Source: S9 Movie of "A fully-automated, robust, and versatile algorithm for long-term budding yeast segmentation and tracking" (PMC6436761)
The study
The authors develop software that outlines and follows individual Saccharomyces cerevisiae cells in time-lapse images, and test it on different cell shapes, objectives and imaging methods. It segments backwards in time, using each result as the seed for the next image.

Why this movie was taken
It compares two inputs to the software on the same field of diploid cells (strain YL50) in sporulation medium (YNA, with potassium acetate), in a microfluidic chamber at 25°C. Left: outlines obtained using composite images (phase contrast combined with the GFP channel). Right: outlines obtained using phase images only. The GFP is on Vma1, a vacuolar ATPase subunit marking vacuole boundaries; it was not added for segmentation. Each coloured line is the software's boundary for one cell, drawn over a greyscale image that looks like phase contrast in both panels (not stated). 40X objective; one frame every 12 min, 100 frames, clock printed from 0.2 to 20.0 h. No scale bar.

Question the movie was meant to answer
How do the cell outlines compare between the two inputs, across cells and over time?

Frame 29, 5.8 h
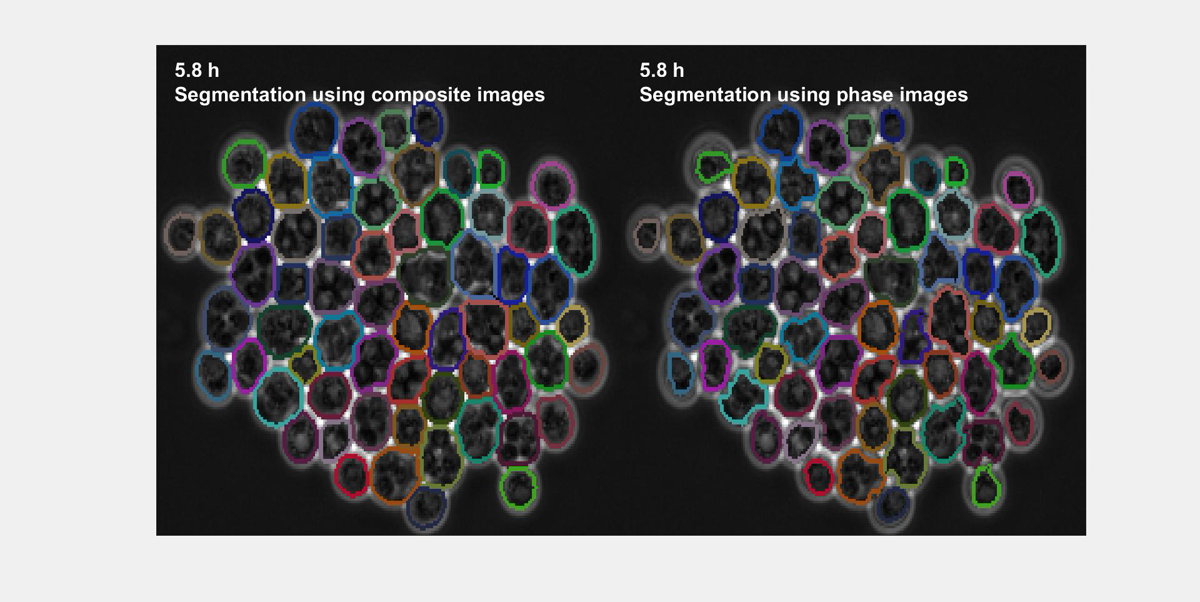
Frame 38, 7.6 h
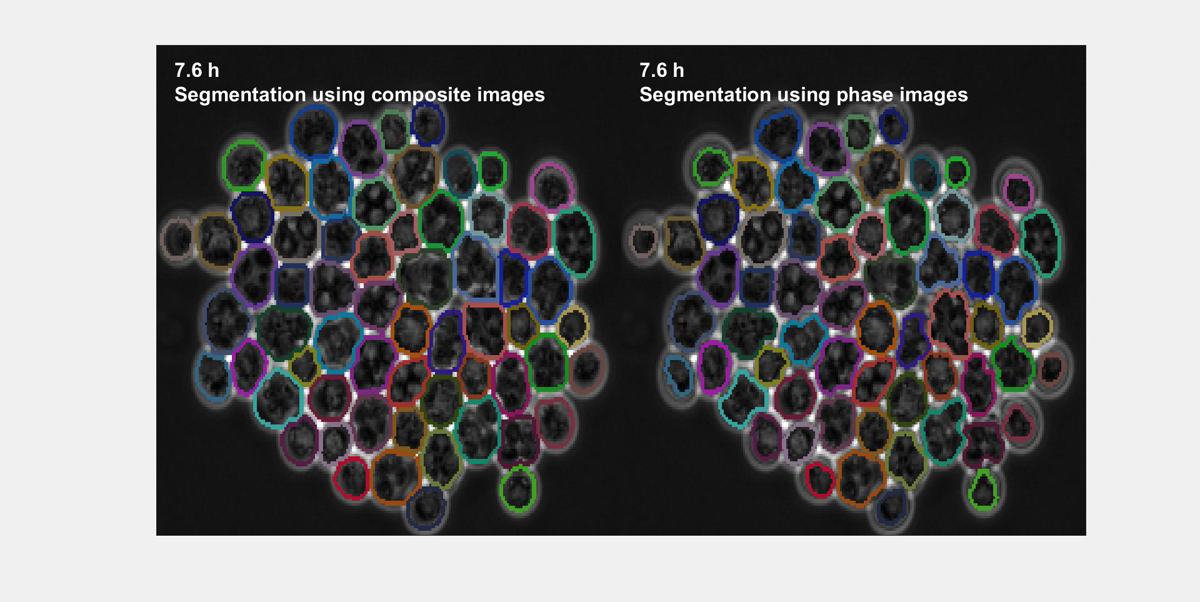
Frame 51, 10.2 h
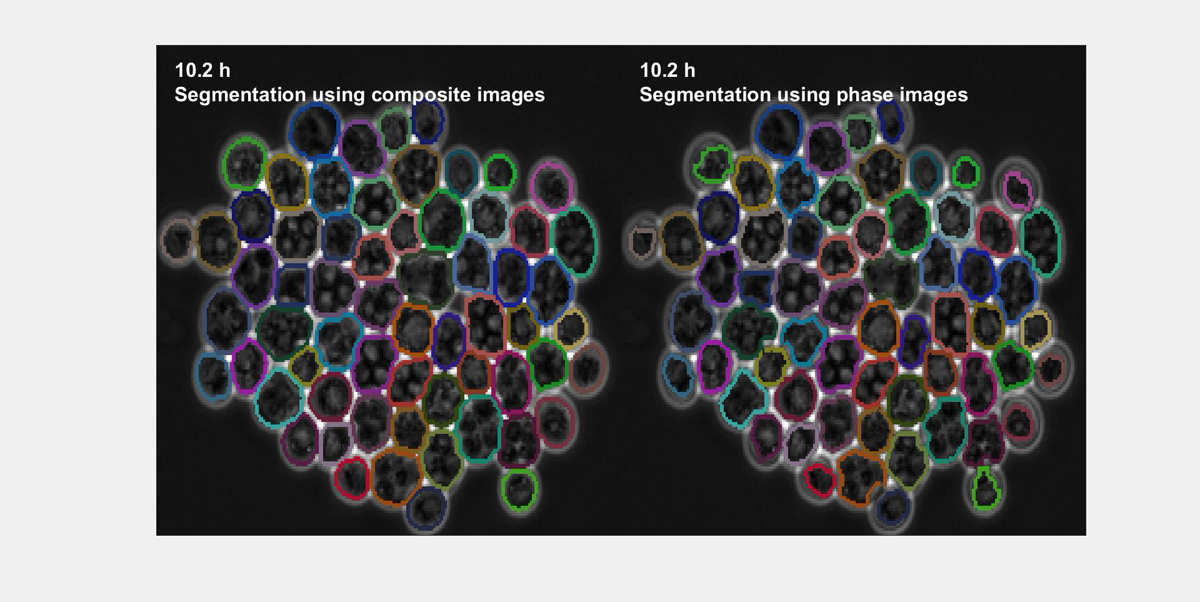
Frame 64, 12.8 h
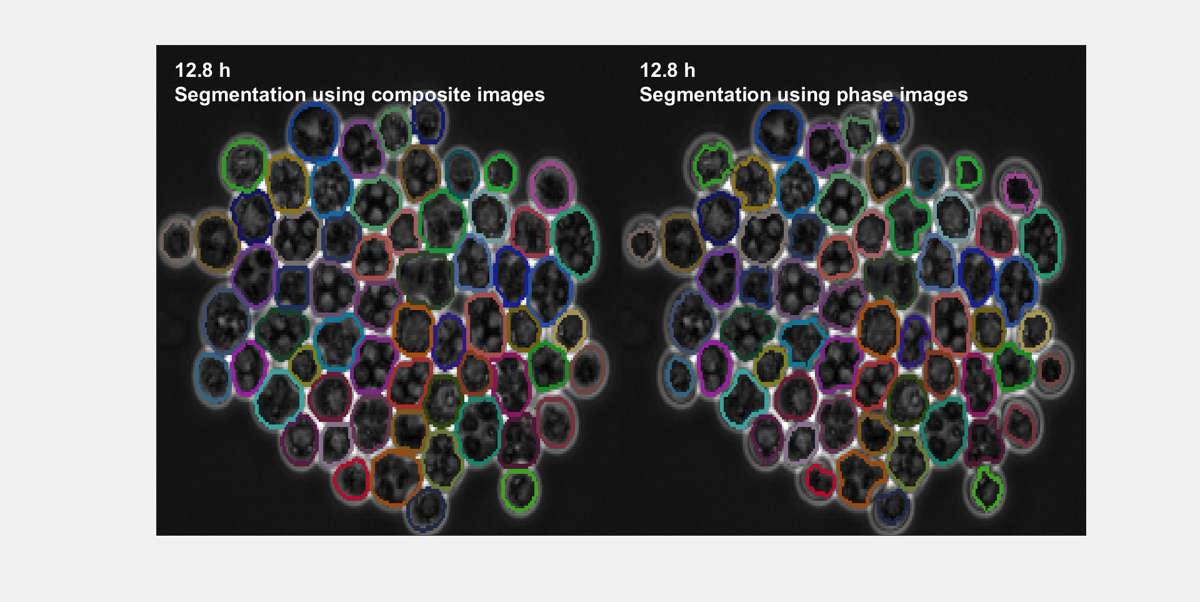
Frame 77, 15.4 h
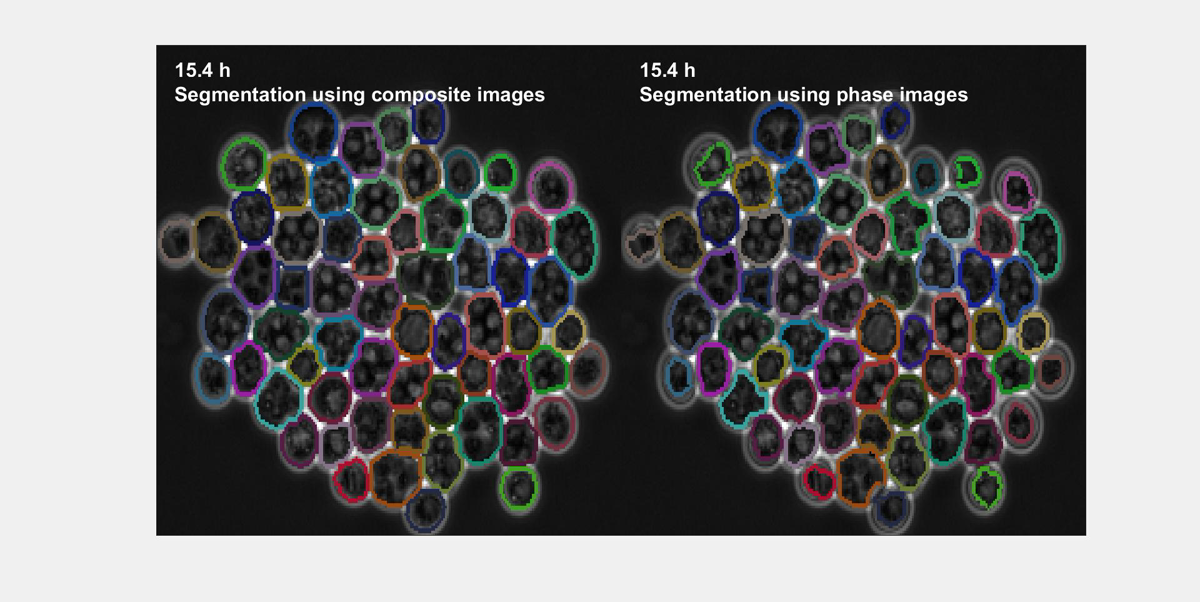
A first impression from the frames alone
Contraction is complete within about one frame in each ascus but spread over 15 h between asci. Seen: at least a dozen cells lose about 10-25% of outlined area, mostly in one 12-min step, between 4.6 and 19.4 h, and gaps open around several. Known: vacuole lysis can compact asci, and entry into sporulation is asynchronous. Inference: the step behaves like an all-or-none switch with a widely variable waiting time. Its true duration may be below the sampling interval.

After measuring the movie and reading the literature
Yeast spore sacs shrink suddenly, hours apart
In one packed patch of sporulating yeast, 17 of 63 outlined cells each lose about a fifth of their outlined area, in 13 of them mostly within one 12-minute frame, at times spread from 4.6 to 19.2 hours; 10 of the 17 are clearly confirmed in the raw image.

The test that would settle the cause, vacuole fluorescence aligned to each contraction, could not be run: no GFP is shown in the frames viewed, and the paper gives one still. What follows is about size and timing in one field.

When budding yeast sporulates, spores form inside the old mother cell, which becomes the ascus. Late on, the mother's vacuole ruptures and digests what is left. The first reader proposed that asci contract in one step at widely different times.

The contraction is real. Movie S8 shows the same field with a phase panel free of outlines, so outlines and raw image were measured separately. In the outlines, 17 of 63 cells show a lasting drop, median 19.7% (12.3-26.8%). Forty cells without a step, at the same frames, averaged +1.0% and never fell more than 8.6%. Ten of the 17 are clear in the raw image. Seven are not: the fit is weak in five and of the wrong sign in two, so these rest on outlines and visual inspection. Bright gaps open around 16 of 17, and focus jumps fall at other frames.

The largest one-frame change is at least 60% of the drop in 13 of 17, but 6 of 17 have two or more intermediate frames. Events run from 4.6 to 19.2 h, with 13 of 17 by 11.4 h.

The interior pattern also changes at the step in 14 of 17 cells, and in 15 of 17 this is the largest interior change of the movie. It is not specific: several cells that never contract show equally large changes.

The best explanation is compaction of the ascus on vacuole rupture, a link stated in a review; time-lapse work places lysis after gamete formation. Failure of the mother's plasma membrane would look the same, and rotation of a lobed ascus could contribute, since projected area is not volume.

The 'switch with a variable waiting time' is only partly supported. There is no meiotic landmark, so the spread may simply be asynchronous sporulation, which is well known. Some spore-bearing cells never contract by 20 h.

The source paper neither mentions nor plots the contraction in what I read. The phenomenon is known in kind. What remains is a measurement of its size and speed in single cells, without an independent field, and the original vacuole-rupture papers could not be read. The next step is to align the existing Vma1-GFP channel to these 17 times.

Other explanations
1. Segmentation or composite-input artefact (about 3% for the set as a whole): contradicted by ten clear raw-phase steps and gap opening in 16 of 17; not excluded for the seven weak cells one by one. The software runs backwards and has a limit parameter on area increase per time point, so it could smear a step (inference); cell 23 is gradual in outline but one frame in raw phase.
2. Turgor loss or leakage from failure of the mother plasma membrane, without vacuole rupture as the cause (about 17%): predicts the same phase images; not distinguishable here.
3. Rotation, tilt or rounding of a lobed ascus in a crowded patch (about 10%): projected area is not volume, and some cells go from lobed to smooth. Against: gaps open and the new area persists. May contribute in single cells.
4. Focus jump: rejected for the set; steps miss the whole-field jumps.

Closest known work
Nearest: PMC10890087 (passages read), a review: rupture of the mother vacuole leads to digestion of incompletely developed spores and compaction of the ascus. Same: the contraction and its proposed cause. Left as new: only the size, speed and spread of projected-area loss in single cells of this field.
PMC6711709 (passages read): time-lapse of vacuolar lysis late in gamete formation; NPC and aggregate clearance coincide with it; in under 25% of cells the vacuole crumples over more than an hour beforehand. Differs: fluorescent markers, no ascus area in the passages read.
PMC6993124 (passages read): meiotic vacuolar rupture as programmed death of the mother cell. 
PMC5100854 (passages read): asynchronous sporulation, attributed to variation in IME1; concerns meiotic divisions, not contraction.
PMC13720134 (opened, keywords not found).
Not read: Eastwood 2012 and Eastwood and Meneghini 2015, the primary vacuole-rupture papers; a guessed id for the latter was not in the open collection. They may contain the kinetics.

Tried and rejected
- Automatic best-step search: false or doubtful steps in cells 3, 38, 45.
- Raw-phase polar fit: edge hops between halo rings, unusable for cells 1, 42, 46, 62; weak or contrary for 16, 22, 27, 37, 47, 55, 57.
- Interior brightness and texture SD: no consistent direction at the step.
- Interior change as a specific label-free marker: dropped, because non-contracting cells also show large peaks.
- First raw-phase script gave no output and was rewritten.
- Interior change without shrinkage (cells 25, 32, 18, 31, 4): mixed in montages, not interpreted.

